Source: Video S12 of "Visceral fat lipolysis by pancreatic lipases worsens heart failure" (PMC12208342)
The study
The authors study how enzymes from the pancreas act on fat cells, using mice, human tissue and cultured cells. In the culture part, 3T3-L1 cells differentiated into adipocytes are filmed live with or without porcine pancreatic lipase extract (PPLE), and with or without enzyme inhibitors.

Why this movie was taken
It is the control for the PPLE series, 3T3-L1 adipocytes without PPLE or inhibitor. Single merged panel: grey is bright-field; green is LipidTOX Green, a neutral lipid stain marking lipid droplets; magenta/purple is TO-PRO-3, a dye whose uptake is used as a measure of membrane permeabilization and cell death. Laser scanning confocal microscope, 20x objective, one image every 3 min; the printed clock runs from 00:00 to 07:00 (hours:minutes). No scale bar is shown.

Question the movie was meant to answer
Over 7 h of imaging without added enzyme, what happens to the lipid droplet signal, TO-PRO-3 uptake and appearance of the adipocytes?

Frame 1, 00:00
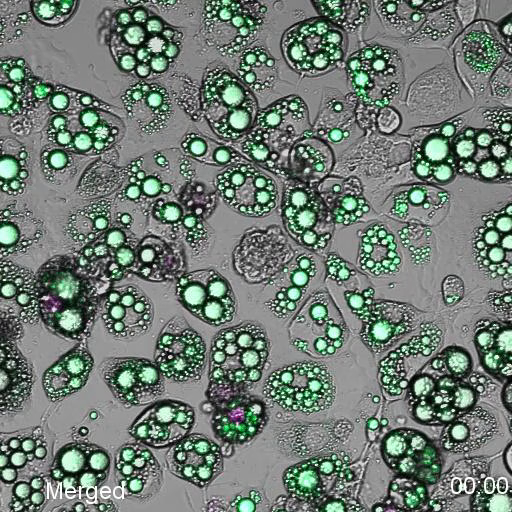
These 3T3-L1 adipocytes store energy as triglyceride, packed in droplets that each have a neutral lipid core under a phospholipid monolayer coated with proteins such as perilipin. Fat cells normally control breakdown from within: their own lipases release fatty acids at a pace the cell can export or re-esterify. Pancreatic lipase is an outside enzyme that escapes this control, and fatty acids freed in bulk can act as detergents on membranes. This control culture receives no enzyme, so it shows how much droplet loss and membrane failure occur without it.

At the start, most cells are well loaded and intact. LipidTOX fills round, sharply bounded droplets, from a few large ones to many small ones per cell, often ringing a clear central area that is probably the nucleus. This multilocular form is typical of 3T3-L1 cells, unlike the single droplet of mature white fat. Differentiation is uneven, since some flat or granular cells hold little stained lipid.

TO-PRO-3, which intact membranes exclude, marks only a few cells, mostly dark, granular ones, some still holding droplets. They were already permeable when filming began, probably from culture or handling stress, and set the background against which new deaths must be counted.

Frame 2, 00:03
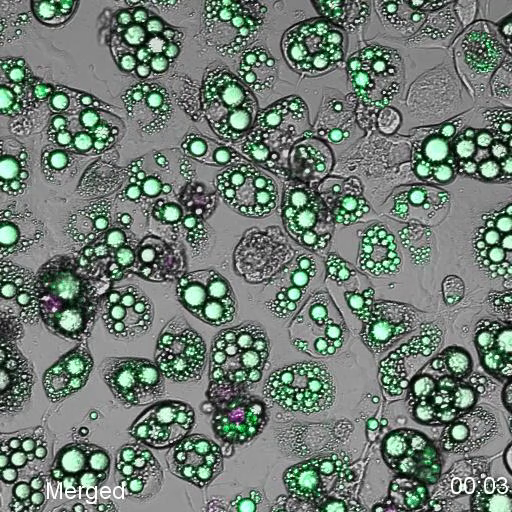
The adipocytes hold steady over these three minutes. Individual droplets can be matched one to one between the frames, with no visible shrinkage, fusion or release, and TO-PRO-3 stays confined to the cells that were already permeable. Triglyceride turnover may well continue, but basal lipolysis and re-esterification are too slow or too well balanced to change droplet size visibly in so short a time.

Appearance alone does not show that a membrane has failed. The rounded, coarsely granular cell with almost no stained lipid, and the smooth, swollen, blister-like body that holds a few droplets among the loaded adipocytes, both look stressed, yet neither takes up visible TO-PRO-3. Their membranes probably still exclude the dye, making them candidates for later death unrelated to added lipase.

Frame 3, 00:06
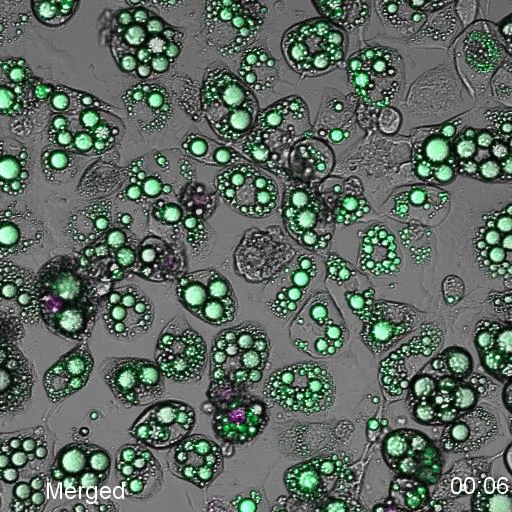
The culture remains stable: over these three minutes the adipocytes keep their droplets at the same size and in the same arrangement, and no additional cell visibly takes up TO-PRO-3. The rounded granular cell and the blister-like body flagged earlier still exclude the dye.

The cells that were already permeable add something useful. The dark cell with a TO-PRO-3-positive patch beside two large LipidTOX-stained droplets keeps both of them, so a failed plasma membrane does not by itself quickly empty the triglyceride store. That makes sense, because droplets are held together by their own phospholipid and protein coat, and their core does not dissolve in water, so it needs a lipase to break it down. The loaded adipocytes next to this cell also stay intact and dye-free, so there is no sign so far of damage spreading from dead cells, though six minutes is too short to rule out a slower effect.

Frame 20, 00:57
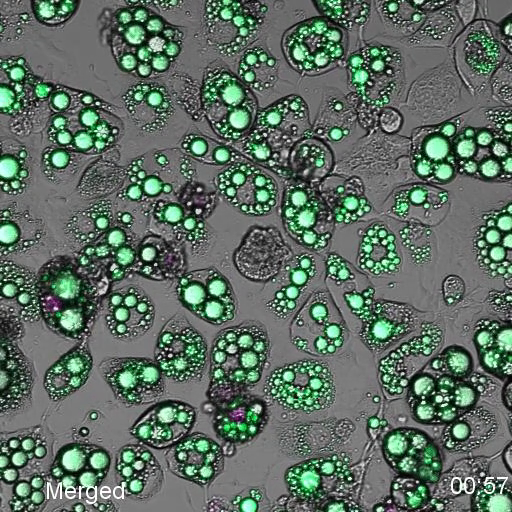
The loaded adipocytes keep their triglyceride store through nearly an hour without enzyme. The large droplets hold their size and place within each cell, and no new cell visibly takes up TO-PRO-3. LipidTOX brightens in droplets across the culture, with the area of bright stain growing by about half since 00:06, yet the droplets do not grow. A rise shared by the whole culture is more likely continued dye uptake than new lipid synthesis. At the least, there is no sign of net lipid loss, so any basal lipolysis is small compared with the store or is balanced by re-esterification.

The clearest change is in the lipid-poor granular cell. Its rounded lobes swell and sink again: one large lobe stands out at 00:36, and by 00:57 only two shallow bulges remain on that side, under a darker rim. The cell still excludes TO-PRO-3, so this is surface remodelling behind an intact membrane, probably blebbing or ruffling driven by its actin-myosin cortex, perhaps with weakened adhesion. It could be early stress, but it does not commit the cell to die. Its loaded neighbours do not follow, which suggests a problem of this one cell.

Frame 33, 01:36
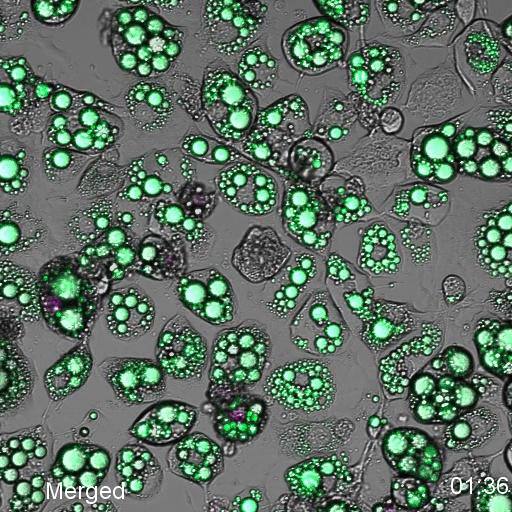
The lipid-poor granular cell is still actively reshaping its surface. Its rounded lobes swell out and draw back over minutes: a crown of lobes stands out at about 01:09 to 01:21 and gives way to a blunter, angular edge by 01:36, while the cell stays in place and excludes TO-PRO-3. Such repeated cycling probably reflects blebbing or ruffling, with cortical actin yielding locally, then reassembling and contracting with myosin. That needs ATP, so the cell is probably alive, though perhaps stressed or poorly attached.

In the blister-like body the few stained droplets have changed position, unlike the fixed droplets of the loaded adipocytes. Its interior is probably more fluid, with less cytoskeleton to hold them, yet it too excludes the dye.

Elsewhere the adipocytes keep their large droplets at the same size and in the same arrangement, and TO-PRO-3 remains confined to the original permeable cells. Their intact neighbours still show no spreading damage after more than an hour and a half.

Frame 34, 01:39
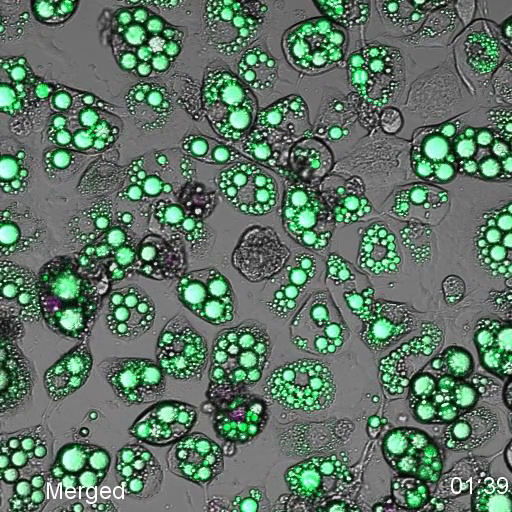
The adipocytes hold their state over these three minutes. Each loaded cell keeps the same droplets in the same arrangement, and TO-PRO-3 stays in the cells that were already permeable. The lipid-poor granular cell changes its lobes only slightly and still excludes the dye, which fits the reversible surface activity described before.

The tightly packed droplets are informative. In the cells with crowded large droplets, and in those where small droplets ring a clear centre, neighbours appear to press against each other yet remain separate, with no visible merging. Oil drops in water would tend to coalesce to reduce their surface area, so the phospholipid and protein coats are probably still intact and keeping the cores apart. The same coat, with perilipin in other adipocyte work, also limits access of the cell's own lipases, which would help explain the steady stores here, although this movie does not show the coat directly.

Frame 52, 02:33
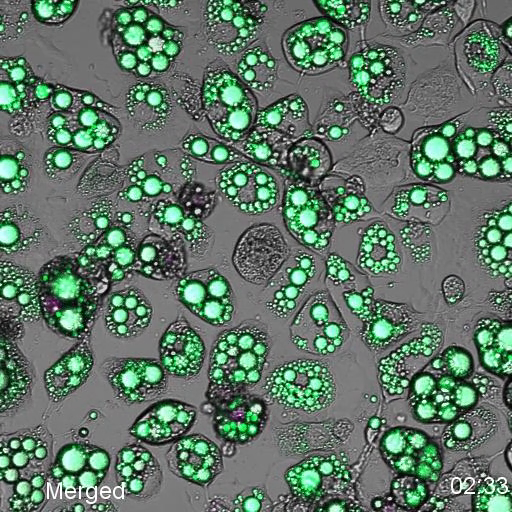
The lipid-poor granular cell has left its cycle of lobing. It is still lobed at 01:48, becomes smooth by about 02:00, and stays so to 02:33 as its dark rim fades. Its outline area grows by about a tenth from the lobed phase at 01:48, but only back to its value at 01:36, so the cell is more likely relaxing and flattening than swelling, though stress or ATP loss remains possible. It still excludes TO-PRO-3, so the membrane holds.

One loaded adipocyte with many small droplets draws in gradually to a more compact, pear-shaped outline with a darker rim, and its droplets shift as the cell body narrows. This is probably cytoskeletal contraction or partial loss of adhesion, not lipolysis, because the droplets are repacked without obvious loss of LipidTOX-stained lipid.

Most other adipocytes keep their large droplets, and no clear new TO-PRO-3 uptake appears. The brightest permeable cells have begun to lose TO-PRO-3 signal, one by about a third since the start. They have not regained intact membranes; bleaching or loss of nuclear DNA is likelier. Without enzyme, individual cells change shape without general lipid loss or membrane failure.

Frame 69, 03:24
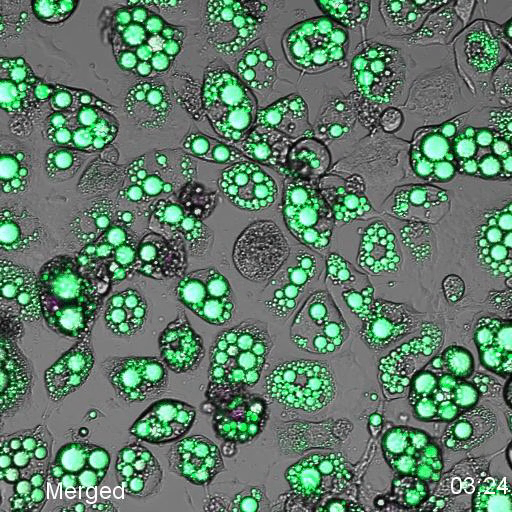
The lipid-poor granular cell has kept its smooth outline for the whole interval. It is now nearly circular, with granules spread evenly to a thin edge, and its area is unchanged, with no further lobing. Its cortex is probably quieter and the cell flatter. The lack of continued swelling argues against runaway volume gain, but a stressed or ATP-depleted cell remains possible. It still excludes TO-PRO-3.

The pear-shaped adipocyte keeps contracting: its droplets crowd into the rounded body, leaving a granular, droplet-poor cap at the tapered end. Two neighbours with rings of droplets also draw in slightly, their droplets packing closer without obvious shrinkage. Cytoskeletal tension or weakening adhesion probably explains this better than lipolysis, so mild retraction now extends beyond one cell.

The blister-like body keeps its stained droplets, now drawn together into a compact chain beside the largest one. LipidTOX there rises slightly, as it does across the culture, so the body shows rearrangement inside a fluid interior rather than lipid loss. Elsewhere stores hold, with no clear new TO-PRO-3 uptake.

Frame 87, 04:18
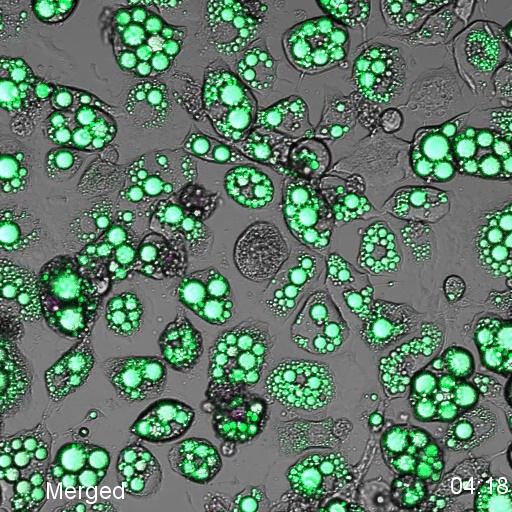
Mild retraction is spreading to more adipocytes without lipid loss. The oval cell with a ring of small droplets around a few large ones loses about a sixth of its outline area, mostly after about 04:00, and its droplets pack inward. A smaller ring cell shrinks by a similar fraction and closes much of its clear centre, and an angular loaded cell becomes a smooth oval with a darker rim. The stained droplets are crowded together rather than visibly consumed, so cortical tension or weakening adhesion remains the likeliest cause, perhaps from prolonged imaging stress. None of these cells takes up visible TO-PRO-3, and most other adipocytes keep their shape, so the change belongs to single cells rather than to the whole culture.

The blister-like body keeps its stained droplets, and the lipid-poor granular cell holds its size with slight corners along its edge, so its cortex still carries some tension.

One flat, lipid-poor cell now shows clustered round, unstained vesicles, probably fluid-filled vacuoles, though focus could contribute. It too excludes the dye.

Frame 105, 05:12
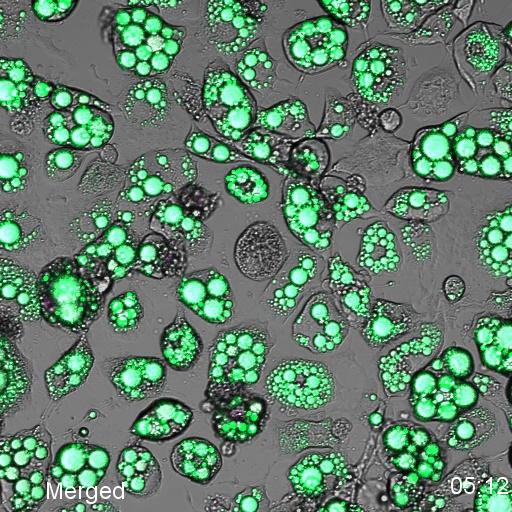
Two loaded adipocytes now change in ways other than retraction. In an elongated cell with two droplet clusters, the smooth, clear cytoplasm roughens from about 04:36, the strip between the clusters narrows into dark folds, and by 05:12 rounded clear blebs stand out on both flanks. Its membrane has probably lifted off a contracting cortex, and blebs that persist instead of drawing back suggest failing ATP or volume control. A heavily loaded, dark-rimmed adipocyte loses that rim as a thin outline lifts away from its droplets, so it is swelling or flattening. Both keep their LipidTOX-stained droplets, and neither takes up visible TO-PRO-3.

In a cell that was permeable from the start, two large droplets that had not moved for hours are still apart at 05:09 and lie together at 05:12, as the cell body shortens. So sudden a step suggests that a support between them gave way. They may be coalescing or merely pressed or overlapped; a single focal plane cannot decide. Their lipid stays abundant, so this is not digestion.

Retraction continues in the oval ring cell, which loses another tenth of its outline, and droplets crowd in the small multi-droplet cell beside the dead one. Retraction far from dead cells again argues against spreading damage. No clear new TO-PRO-3 uptake appears.

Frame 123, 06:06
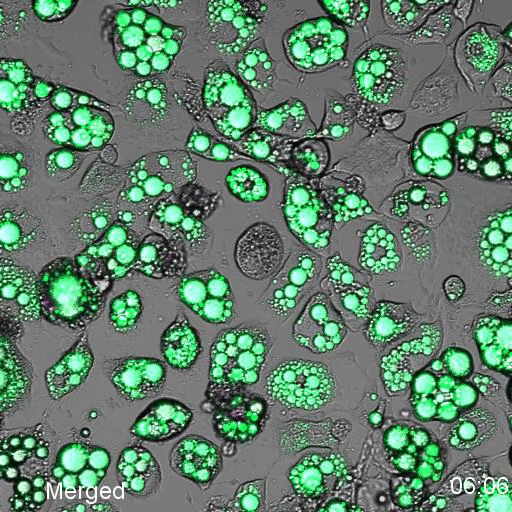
Two well-loaded adipocytes, far apart, begin to fail within minutes of each other. From about 05:24 their droplets gain sharply darker rims, and by 06:06 their LipidTOX signal has fallen by about 40%, while adjacent loaded cells keep theirs. A general focus shift or bleaching would not spare the neighbours. Their cytoplasm is probably diluting around the oil, which raises optical contrast, with some stain lost as well; lipolysis is not established. Neither shows clear TO-PRO-3 uptake yet.

The spindle-shaped adipocyte with one dominant droplet balloons from about 05:45 into a thin, rounded outline, its droplets crowded toward one side of a widening clear cytoplasm. Water entry after failing ion pumping, or detachment of the membrane from its cortex, is likelier than active spreading. It shows no visible TO-PRO-3. In the heavily loaded cell, the lifted outline has become too faint to follow, yet its droplets stay bright.

The lipid-poor granular cell pulls in from one side into a compact, dark-rimmed oval, and the flat, lipid-poor cell narrows and again shows vesicles, so they were probably real. In the dead cell the joined droplets form a rounder mass, but one still slightly elongated. Free oil drops should round up fast once fused, so fusion may be partial or absent. Most other stores hold.

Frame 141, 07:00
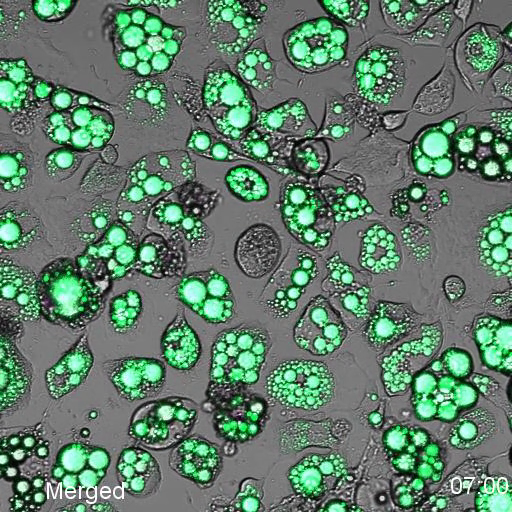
The ballooned spindle-shaped adipocyte has probably lysed. Its outline fades at about 06:24 to 06:27 and is almost gone by 06:45, leaving a cluster of droplets with dark rims. Rising water pressure probably tore a membrane no longer supported by its cortex. LipidTOX there is about half its earlier level, with the small droplets fading most, and TO-PRO-3 shows at most a very faint tint, so dye uptake may undercount deaths.

The two dark-rimmed adipocytes have now lost more than half of their LipidTOX signal, and a nearby chain-like cell starts the same change at about 06:40. In one of the two, TO-PRO-3 appears weakly at the central clear area, probably the nucleus, at about 06:48, more than an hour after its rims darkened. Cytoplasmic dilution or small leaks may therefore come before visible dye uptake.

An almond-shaped adipocyte, which had slowly contracted by about a fifth, swells from about 06:18 and regains its starting area, a clear space widening around its droplets, so retraction can precede swelling. The angular cell that had rounded has instead spread again, so retraction can also reverse. The flat, lipid-poor cell tightens into a teardrop.

Over seven hours without enzyme, a few cells fail individually, but most adipocytes keep their shape and lipid. Even the lysed cell keeps visible droplets.

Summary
3T3-L1 adipocytes store triglyceride in coated droplets and release it through their own regulated lipases. Without added enzyme, that store held for 7 h in most cells: large droplets kept their size and neighbours, while LipidTOX brightened across the culture, mostly in the first 3 h, probably through continued dye loading rather than lipid synthesis. From about 02:00, scattered adipocytes retracted and crowded their droplets, the strongest losing about a third of their outline area, probably by cortical contraction or weakening adhesion. One angular cell later spread again. A lipid-poor granular cell alternated lobed and blunter outlines until about 02:00, then stayed smooth and shrank after about 04:30. In one permeable cell, two large droplets came together between 05:09 and 05:12.

Failures were individual and late. An elongated adipocyte formed lasting blebs from about 04:36, and a heavily loaded one lost its sharp rim at about the same time; both kept their stained lipid. Two well-loaded cells developed dark-rimmed, dimmer droplets from about 05:24. A spindle-shaped adipocyte ballooned from about 05:45 and lost its outline from about 06:24. An almond-shaped cell that had slowly contracted was swelling from about 06:18. TO-PRO-3 did not simply persist in the original permeable cells: it faded by roughly half to two-thirds by 07:00.

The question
Without enzyme, most adipocytes kept their LipidTOX-stained droplets and general appearance (compare 00:00, 04:18 and 07:00). Several retracted, and a few blebbed, swelled or lost their outline after about 04:30. New TO-PRO-3 uptake was almost absent: one dark-rimmed cell gained a weak central signal at about 06:48, and the lysed spindle cell showed at most a very faint tint. In the matched PPLE movie, by contrast, TO-PRO-3 spreads through most of the culture and the stained LipidTOX area falls by about 70% from its peak, so both stains can report damage in this system.

The movie answers clearly for droplet retention and appearance, but only partly for death. TO-PRO-3 faded in cells already permeable and was barely detectable in the lysed cell, so a low signal does not establish survival. LipidTOX brightness drifts, so it is not a direct measure of lipid mass.

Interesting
1. Dark droplet rims and LipidTOX loss come before TO-PRO-3. In the two cells, LipidTOX fell by more than half while adjacent cells kept theirs, and in one of them the dye became visible only about 80 min after the rims darkened. Cytoplasmic dilution, stain loss or partial lipolysis could explain the dimming. I am confident of the order in that one cell, unsure of the cause. Test with cytosolic GFP leakage, z-stacks, and lipase inhibition with glycerol measurement.

2. TO-PRO-3 fades in cells that were permeable at the start. Bleaching, DNA degradation, focus drift or the brightening lipid stain around it could cause this, and each would make late counts underestimate death. The fading is fairly certain. Test by varying light exposure, re-adding dye at the end, and using a second death dye with z-stacks.

3. Two droplets in a permeable cell join within one 3-min interval after 5 h apart, while packed droplets in intact neighbours stay separate. Phosphatidylcholine supply is known to limit droplet coalescence in other cells [PMC10866454], so decay of the coat after death could permit fusion. But the joined mass stayed slightly elongated for nearly 2 h, so the droplets may only be pressed together or overlapping. Confidence is low: one case, one focal plane. Test with tagged perilipin and z-stacks in deliberately permeabilized cells.

